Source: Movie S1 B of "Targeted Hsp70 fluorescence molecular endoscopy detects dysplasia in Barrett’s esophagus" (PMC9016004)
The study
The authors test a fluorescently labelled 14-mer peptide, Hsp70-TPP, which binds the stress protein Hsp70, as an imaging probe in patient-derived organoids, a mouse model and resected human esophagus.

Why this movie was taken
To follow the peptide in a living organoid grown from a patient's Barrett's esophagus biopsy (probably line Hu108; the paper is inconsistent on whether it was dysplastic). Organoids were freed from Matrigel, incubated about 10 min with carboxyfluorescein-labelled peptide (probably 100 µg/ml), washed, re-embedded in Matrigel and filmed at once on an epifluorescence microscope. Single merged panel: bright field in grey, FITC channel (labelled peptide) in green. One frame about every 2 min, 0-7.5 h. Exposure was automatic and brightness and contrast were adjusted afterwards, so overall intensity may not be comparable between frames. No clock or scale bar is visible in the frames checked.

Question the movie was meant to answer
Where is the labelled peptide in and around the organoid, and does its distribution change with time?

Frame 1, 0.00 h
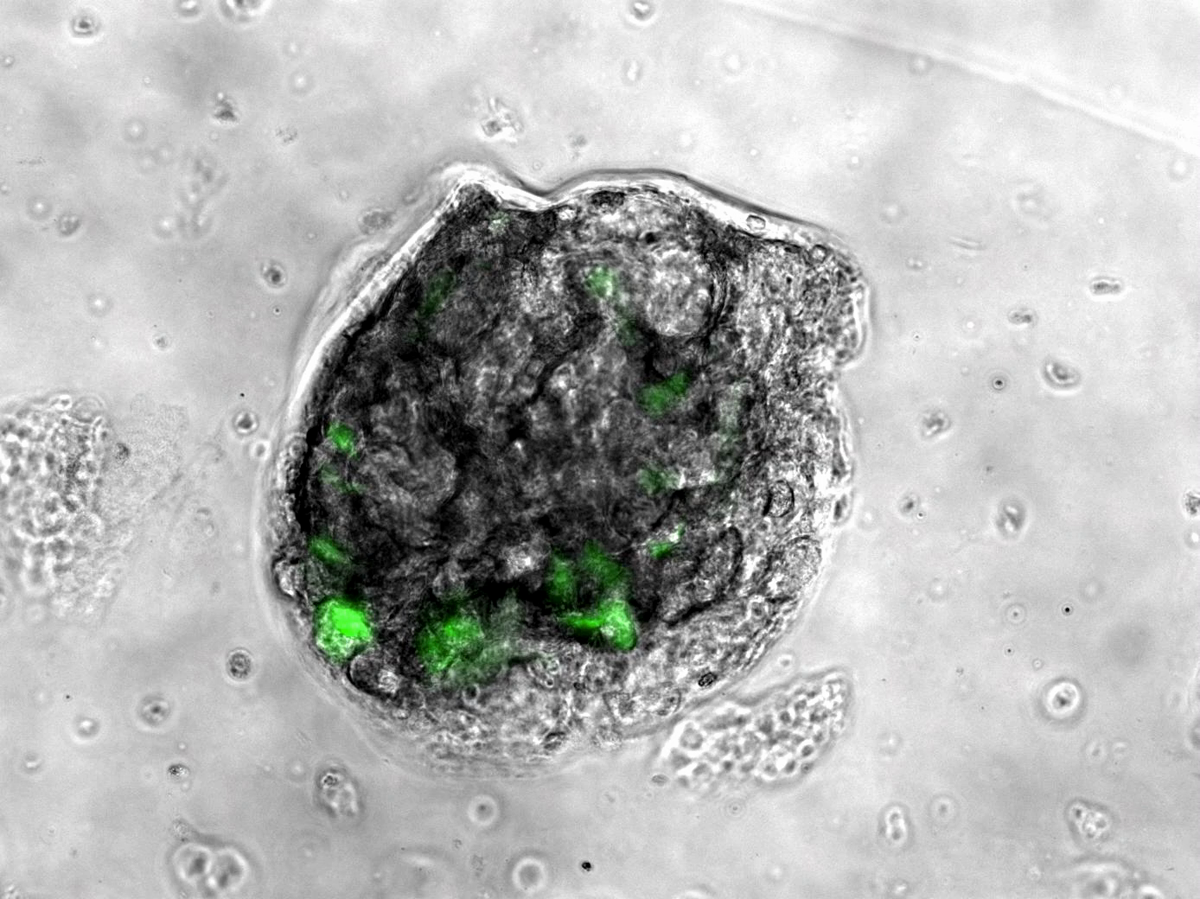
A Barrett's organoid is a self-organising epithelium grown from progenitor cells in a patient biopsy. Its columnar, often mucus-secreting cells normally face their apical surfaces toward one or more lumens, which collect mucus and shed dying cells, and their basal surfaces toward the Matrigel. Inside these cells, Hsp70 refolds damaged proteins and restrains apoptosis. In other work, breast cancer lines that display Hsp70 on their plasma membrane bind this type of 14-mer and take it up within an hour at 37 °C, whereas a scrambled peptide stays out [PMC4148261]. The experiment asks which cells hold the peptide after a brief exposure, and whether it spreads, moves inward or is lost.

This organoid is already a large, compact mass, with a paler, cobblestone-like cellular rim around a dense, folded interior that probably contains packed epithelium and luminal debris. The peptide sits in a broken ring along the margin of that dense interior: three strong depots near its lower edge and small, weaker patches up both flanks. Most of the rim, the centre and the neighbouring cell fragments show little, although the display cutoff hides weak label. Because the exposed rim looks largely unlabelled, access alone does not explain the pattern. Local differences in available Hsp70 could, but so could leaky dying cells or peptide trapped in mucus or clefts. Epifluorescence blends depths, so surface binding and internalisation cannot yet be separated.

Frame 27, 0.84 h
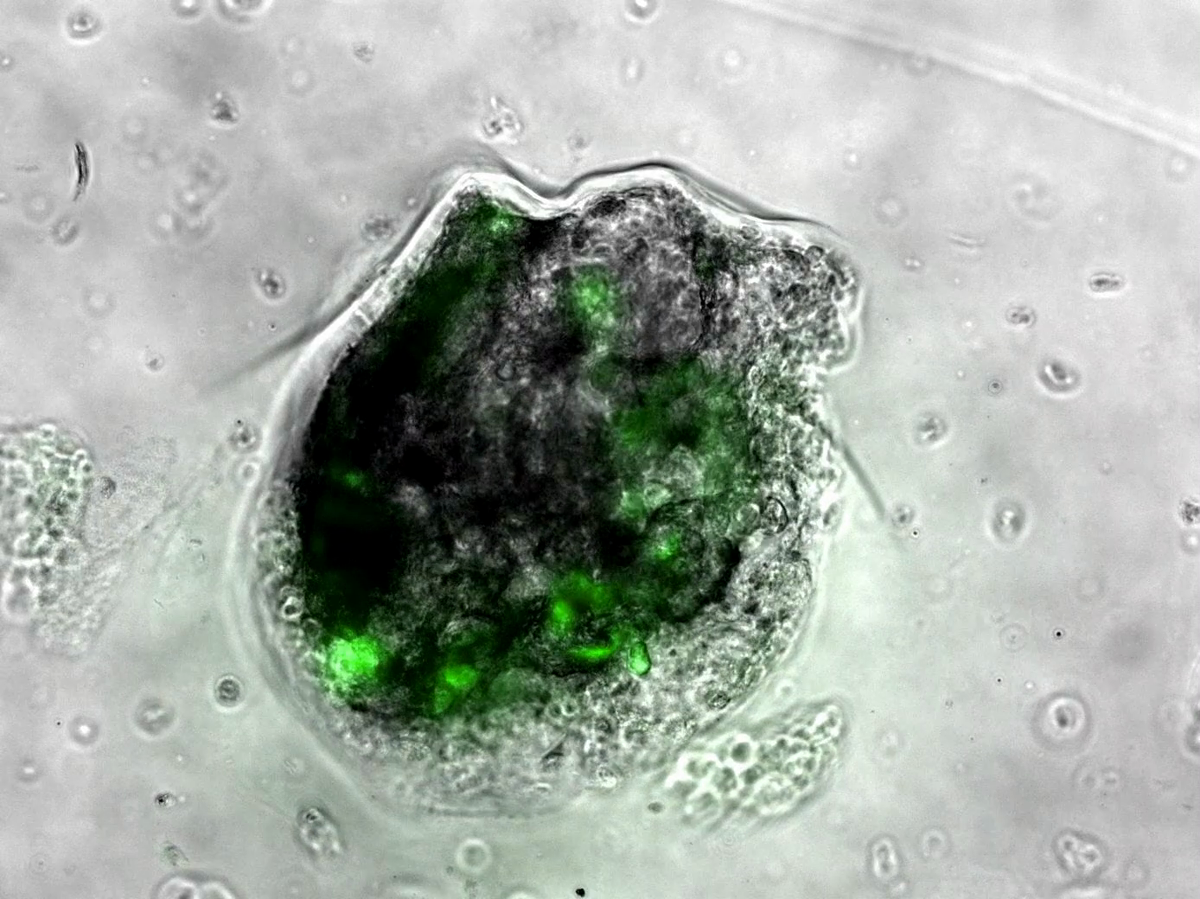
The organoid slumps or spreads quickly after re-embedding and carries its peptide depots with it. Its lower core and strongest depot move outward by roughly 5–7% of the core's height, almost all within about 35 min, while the upper edge hardly moves. The gel beyond the lower rim and the neighbouring cell fragments shift the same way. A contracting organoid would draw gel inward, so tissue pushing outward, or soft gel still settling around it, fits better. Thin, straight lines that appear beside both flanks from about 0.6 h are probably creases in this strained matrix.

The core also turns much more opaque: its transmitted light falls by about half while the gel's stays nearly constant. Cells packing more tightly, tissue thickening or dying cells scattering light could each do this.

The strong depots keep their peptide while weaker label becomes apparent along both flanks, mostly within the first 8 min. That is too fast to need new Hsp70 synthesis; residual or released peptide may be binding nearby cells, but automatic exposure could also reveal label already there. The dense centre stays nearly unlabelled, although opaque tissue could hide peptide there. A faint haze beside the lower rim could be leaking peptide or out-of-focus light.

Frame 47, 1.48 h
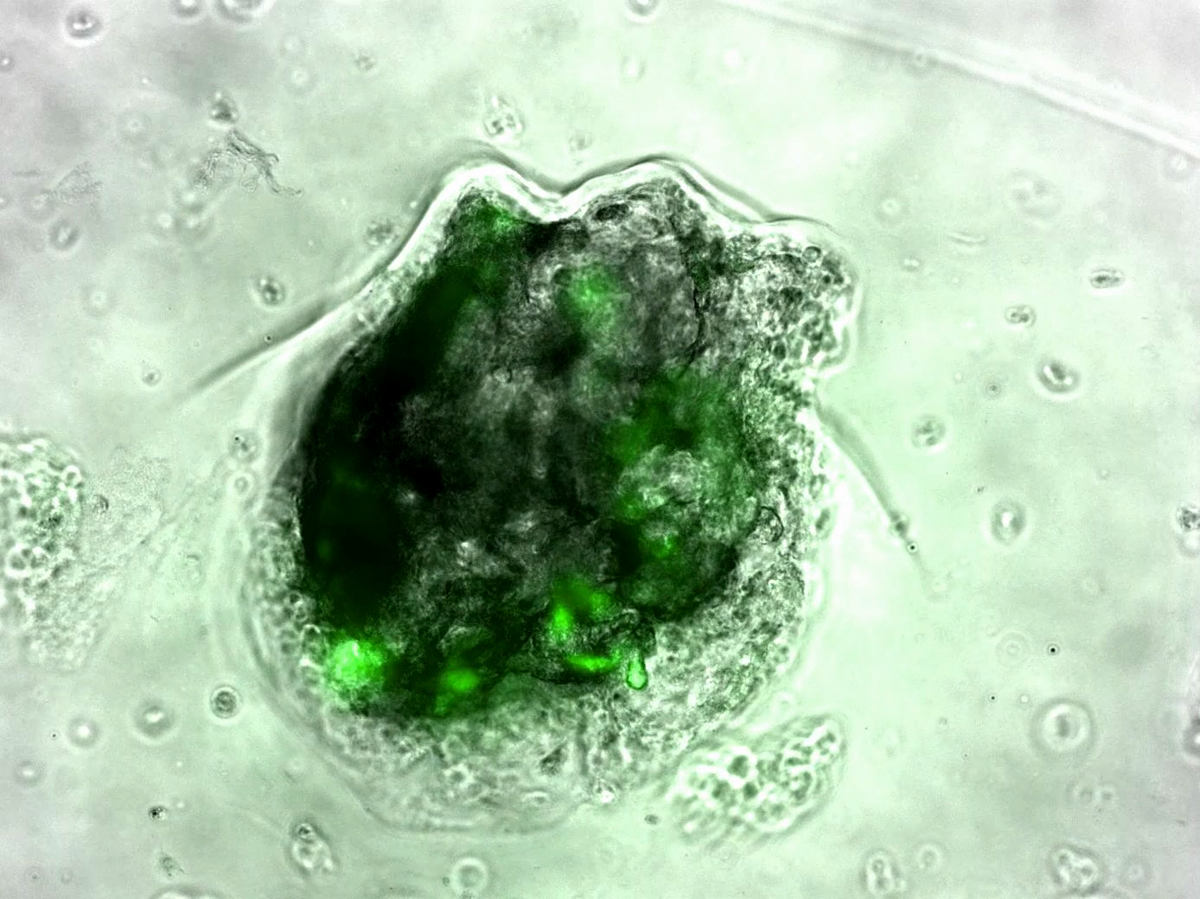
The depots hold their peptide in place while a haze spreads around the organoid. It emerges beside the lower rim and the flank opposite the strongest depot at about 1.1 h, then extends through the gel, fading toward the far corners. Peptide washing out of tissue or Matrigel could do this, since a 14-mer should diffuse readily through gel. But the weaker patches on the opposite flank brighten with it, while the strongest depot barely changes. Bleaching of the brightest label offset by longer automatic exposure, or haze added over everything, would give the same pattern, and part of the apparent onset is haze rising above the display cutoff. The rise alone therefore does not prove washout.

The veil now over the dense centre probably belongs to this haze, so it is not evidence of penetration. The retained depots suggest binding or trapping, without showing that Hsp70 is the anchor.

The matrix lines lengthen outward from both flanks, and the gel beyond the lower rim and the neighbouring fragment still move away from the organoid, more slowly than before. Strain is therefore still rising through outward spreading, or gel yielding with the tissue, rather than contraction.

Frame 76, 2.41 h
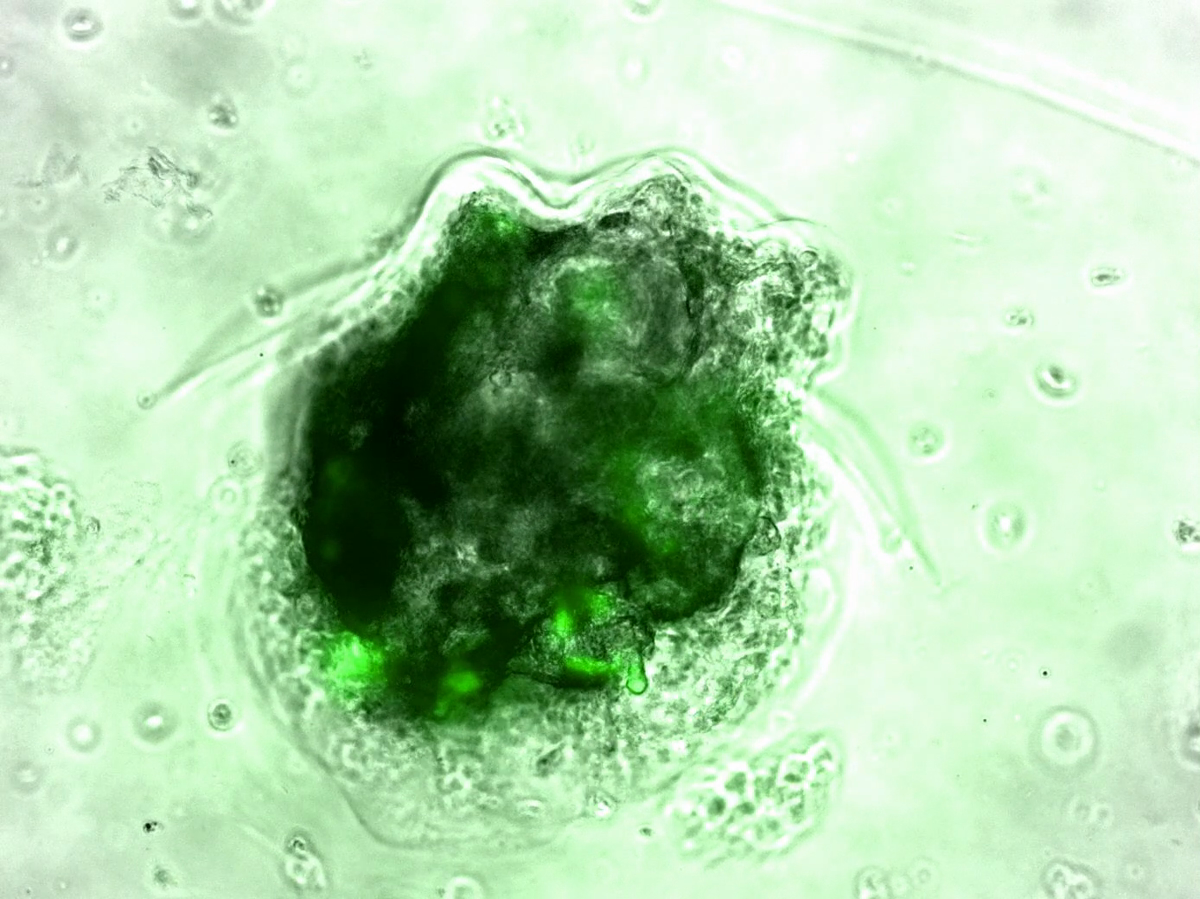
The organoid's outer epithelium is loosening and spreading while its dense core stays compact. Cells become distinct along the upper flank, where the rim had looked smooth, and the lower rim creeps further into the gel. Rim cells could be migrating or flattening outward; the core does not shrink, so it is unlikely to be pulling inward from them. Gel above the organoid stays put, whereas gel and a cell fragment beyond the lower rim move outward with the tissue, so the rim seems to push or carry the matrix locally rather than the whole gel settling. A debris clump also drifts outward. The earlier "creases" on both flanks have broadened into tapering bands that join the rim, so they may instead be stretched matrix folds or thin cellular extensions.

The strongest depots stay with the same tissue, consistent with bound or trapped peptide. On the opposite flank, labelled patches lose their sharp edges, through slow release or as folds move out of focus. The surrounding haze and the faint veil over the core both rise gradually, so the veil still does not demonstrate inward penetration.

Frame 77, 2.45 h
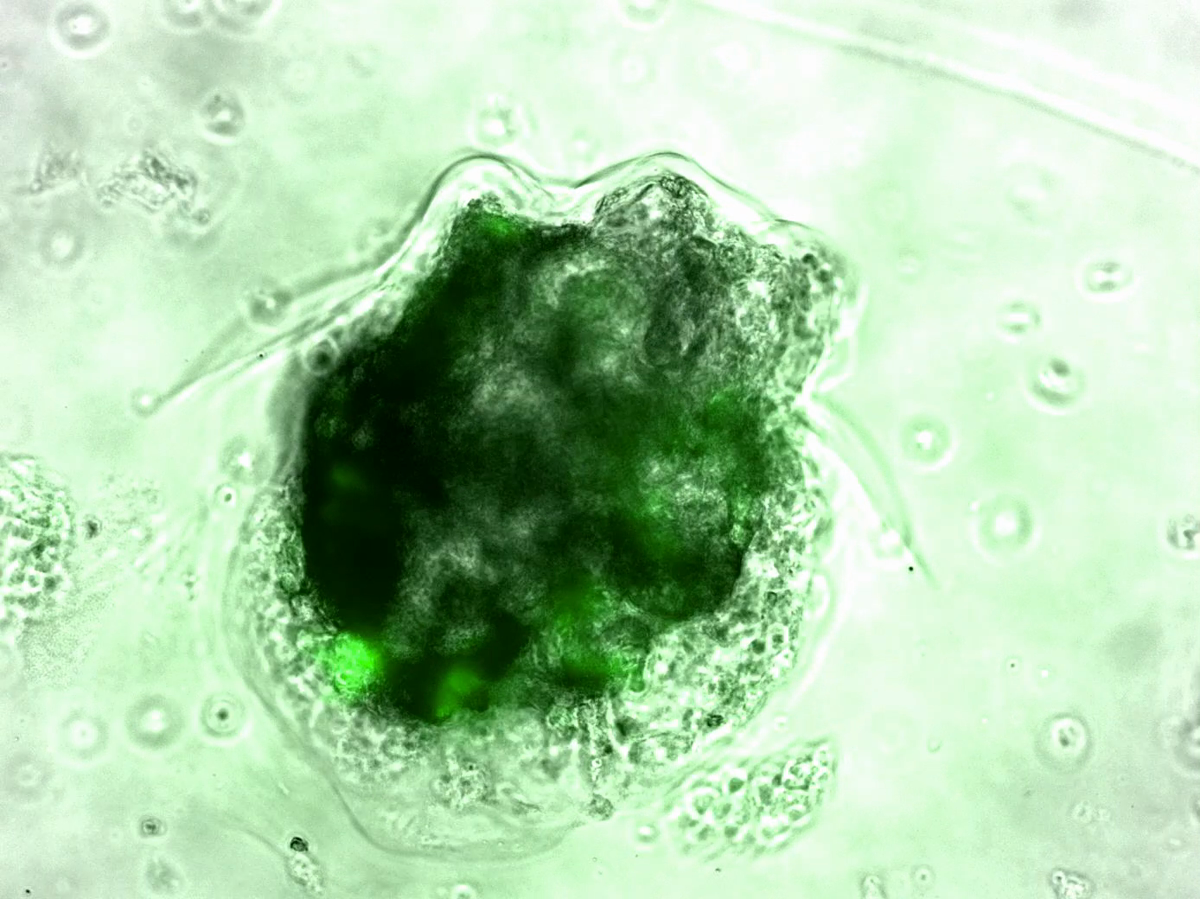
The organoid probably did little in these two minutes; the focal plane moved to another depth. Core folds, rim cells and free particles throughout the gel all change sharpness together, which no cellular process would coordinate so quickly. The shift shows instead that the peptide depots sit at different depths. The depot at the lower flank stays bright and looks granular among rim cells, whereas the sharply outlined patches beside it, with a small stalked bulb, blur into a dim glow in the same place. That bulb may be a bleb from a stressed cell or a mucus droplet; its labelled outline alone cannot show membrane Hsp70. The neighbouring cell fragment beside the depot's flank also proves to carry a labelled patch, now sharper, so peptide is not confined to this organoid.

The dimming is therefore not evidence of release or uptake, and the dense core gains no clear label. Free gel particles kept the same sharpness through the preceding hour, so the gradual loosening of the rim seen then was not a focus effect of this kind.

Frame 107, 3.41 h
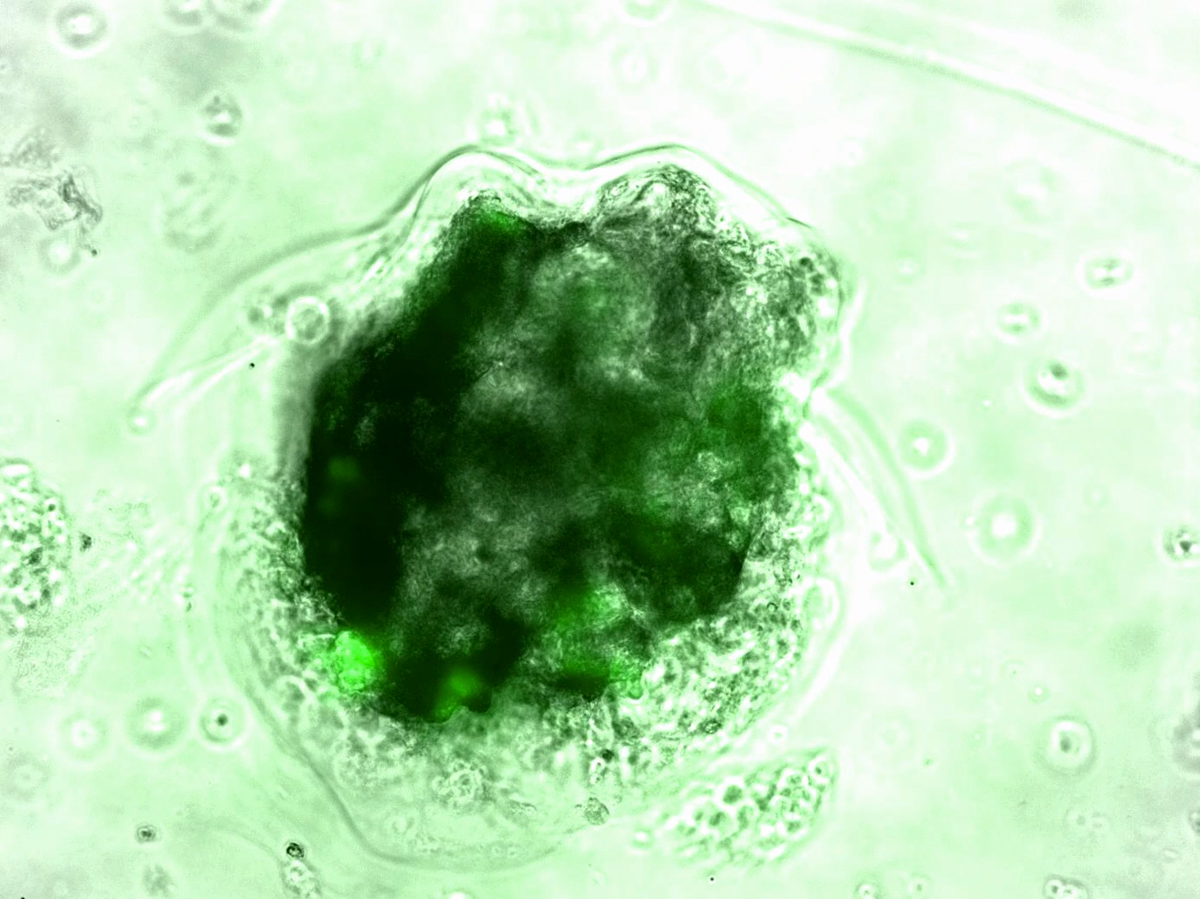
The organoid's outer sheet keeps extending into the gel while its core barely changes size. On the flank with the long tapering band, the band broadens into a curved veil continuous with the rim, and the lower part of that flank advances too. The opposite band lengthens only slightly. A graded widening that runs smoothly into the rim fits a spreading epithelial edge or matrix pulled by it, but the contrast cannot separate the two. A round, clear body beside the core moves outward along this flank and looks larger. It may be a rounded or swollen cell or a mucus droplet, though focus could account for some of the growth.

The strongest peptide depot stays with the same tissue for the whole hour, supporting stable binding or trapping. Weaker patches sharpen briefly between about 2.7 and 2.9 h, but free particles in the gel sharpen and blur with them, so the focal plane visited another depth and came back. The slower fading of label on the opposite flank could still be loss, bleaching or haze building over it. The core gains no distinct label, so inward penetration remains unsupported.

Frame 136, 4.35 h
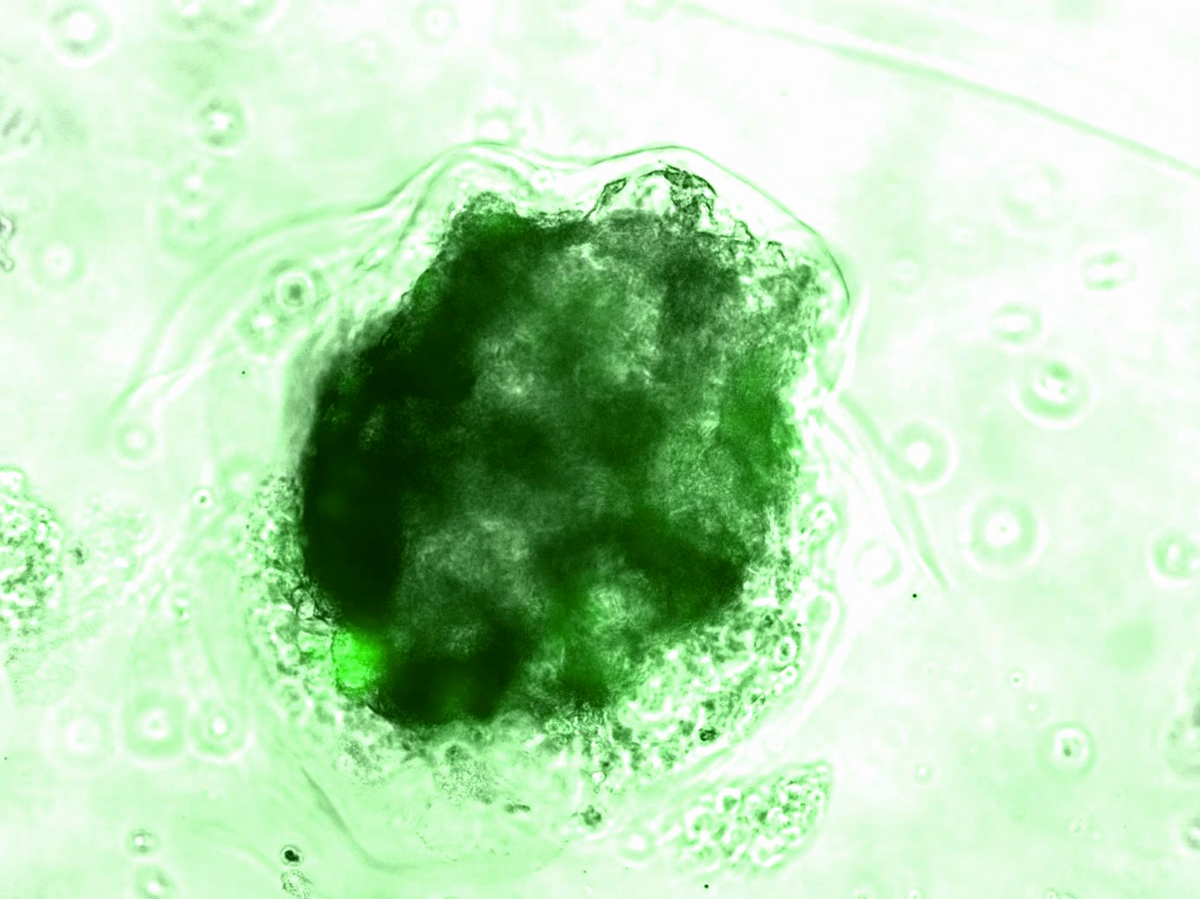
One depot on the organoid's lower side loses its peptide signal in quick, local steps. The patch next to the strongest depot loses about a third of its contrast over its surroundings within roughly 6 min near 3.5 h, and drops again near 3.9 h, leaving a faint smudge. At the first step the focus is steady, the neighbouring patch on its other side keeps its brightness and the strongest depot hardly changes, so bleaching and refocusing are unlikely. The fold may be turning away, or a dying cell or mucus pocket may be emptying; the frames cannot tell these apart. In the label channel alone the strongest depot is not saturated and stays nearly as bright, so it does retain peptide. Whether it binds or traps it more tightly remains a guess.

At about 4.1 h, rim, folds and particles change sharpness together, so the sudden blurring of the other patches then reflects a new focal depth. This plane also shows looped outlines around cells beside the strongest depot. The core keeps its size and gains only a diffuse veil, so inward penetration is still unsupported. The veil-like extension and the cell fragment beside it still creep outward slightly, suggesting spreading or matrix strain has continued.

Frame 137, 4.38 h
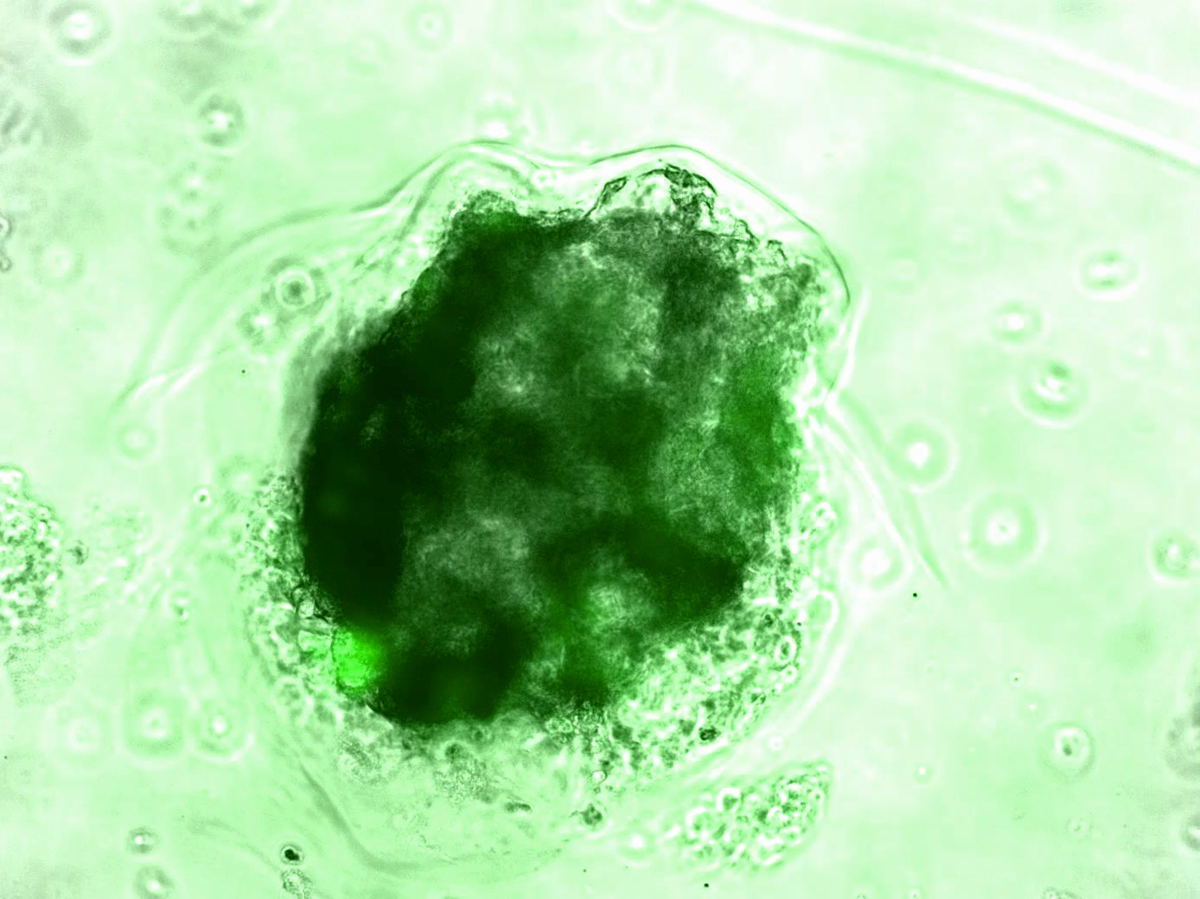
The organoid shows no convincing biological change in these two minutes. Its core folds, cellular rim, veil-like extensions and neighbouring cell fragments keep their outlines, and the strongest peptide depot stays in the same tissue with much the same shape. Whatever drives the slow outward spreading works over tens of minutes, so little movement is expected here.

The gel only looks more strongly labelled out to its far corners: the label channel by itself is unchanged, and it is the bright-field image that darkened, letting existing haze show through. A burst of peptide release should be strongest next to its source and should dim a depot, and neither is seen. The core's stronger tint has the same origin and adds no distinct labelled structure, so it does not show peptide moving inward.

This step says nothing about the slower haze, which has been building gradually in the label channel itself since about 1 h.

